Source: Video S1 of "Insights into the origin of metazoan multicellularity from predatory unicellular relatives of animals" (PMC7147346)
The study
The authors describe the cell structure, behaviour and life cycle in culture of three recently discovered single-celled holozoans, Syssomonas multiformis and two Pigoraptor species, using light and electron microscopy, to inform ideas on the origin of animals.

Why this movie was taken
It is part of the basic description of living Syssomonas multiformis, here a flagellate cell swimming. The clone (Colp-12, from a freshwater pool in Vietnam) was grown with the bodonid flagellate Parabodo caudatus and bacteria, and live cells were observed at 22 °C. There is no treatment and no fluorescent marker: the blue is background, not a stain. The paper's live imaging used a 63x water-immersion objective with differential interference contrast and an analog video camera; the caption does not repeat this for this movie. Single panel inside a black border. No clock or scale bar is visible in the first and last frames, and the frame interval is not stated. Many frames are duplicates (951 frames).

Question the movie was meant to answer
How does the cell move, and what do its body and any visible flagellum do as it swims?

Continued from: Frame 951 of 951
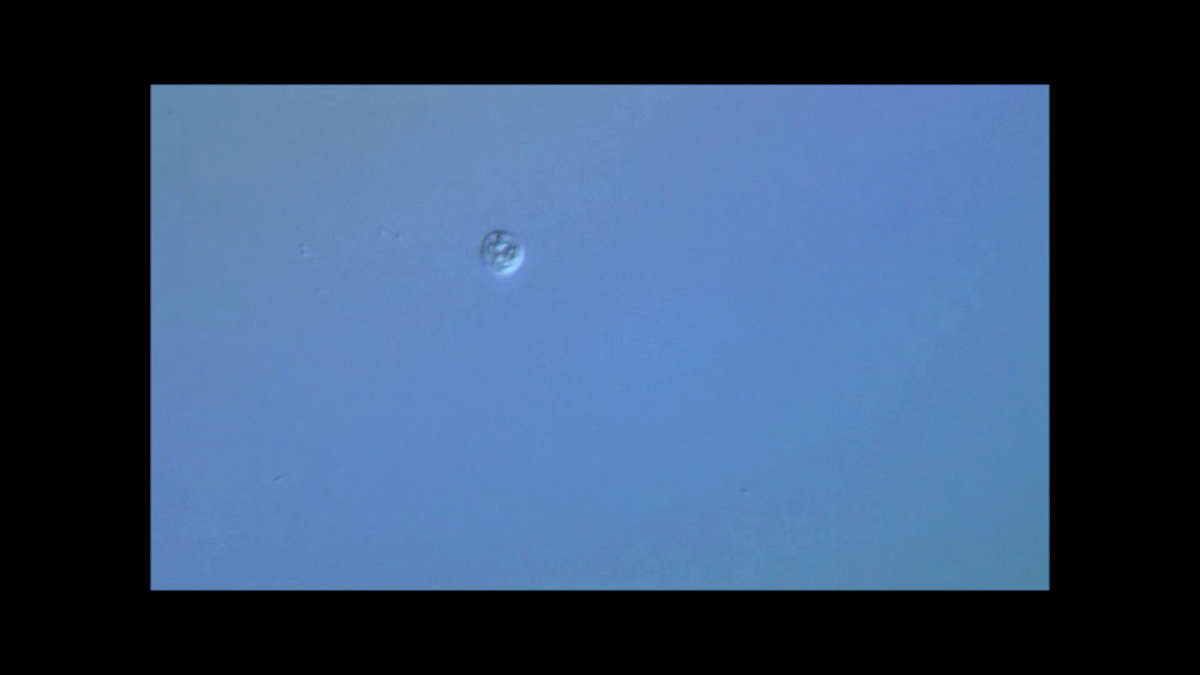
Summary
*Syssomonas multiformis* swims body first with a single flagellum trailing behind. From other work on opisthokont flagella, dynein-driven bending probably supplies the thrust, and continued progress against water's viscosity needs continued force. The frame interval is unknown, so pace is given per 100 frames of the file.

The cell first advances slowly past stationary specks, at about 8 to 23 µm per 100 frames, with the flagellum in view behind it (1–141). It then speeds up, covering about 60 to 65 µm against specks (155–275) and reaching about 110 µm per 100 frames (325–345). It continues along much the same heading with one brief halt (485–501). It later slows to under 10 µm per 100 frames (603–729) and almost stops (729–757). It finally picks up again, gaining about 30 µm (899–951). The backward jumps are mostly field movement, confirmed wherever specks could be followed and probably recentring.

The sharply focused body stays round while its inclusions repeatedly rearrange, probably because it rotates. No prey capture, convincing pseudopodium or division was seen.

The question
The movie answers this largely. It clearly shows forward, body-first travel, best checked against specks at 1–111, 155–345 and 899–951. The flagellum always points away from the advance when seen: through most of 7–135, and briefly around 265, 343, 485, 525, 567, 805, 861 and 937. In the best views (79, 343, 937) it meets the rear of the body and is about 30 to 35 µm long, some three body lengths. The compact body shows no crawling deformation.

Rotation is probable, best supported at 607–655, 667–689 and 699–755, where inclusions drift steadily one way across the body at right angles to its path. Streaming is not excluded. A helical path is only suggested by one brief sideways swing (311–325). The movie does not show the beat or the handedness of rotation.

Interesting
1. The visible flagellum looks straight or gently curved, whether the cell creeps (61–111) or swims at its fastest (337–345). Bending may be confined near the body, have small amplitude or be too fast to capture. I am fairly sure of the appearance, unsure of the cause. High-speed imaging of the whole flagellum, with tracer beads to map flow, would test this.

2. The pace varies more than tenfold along much the same heading. In the slow stretch the body and specks stay in focus together, so hidden travel in depth is unlikely to explain it. The slowing is fairly certain; whether the cell regulates its beat, or is hindered near a surface, is a guess. Three-dimensional tracking at a known frame rate, with beat frequency measured, would separate these.

3. Inclusions keep drifting across the body even when the cell hardly advances (735–755). In the alga Chlamydomonas, rolling comes from a nonplanar flagellar beat (PMC7617974), and whole-body rotation is likely here too, with moderate confidence. Streaming would also fit. Fast volumetric imaging of surface-bound beads and labelled inclusions would tell: rotation carries both together, whereas streaming moves only the inclusions.

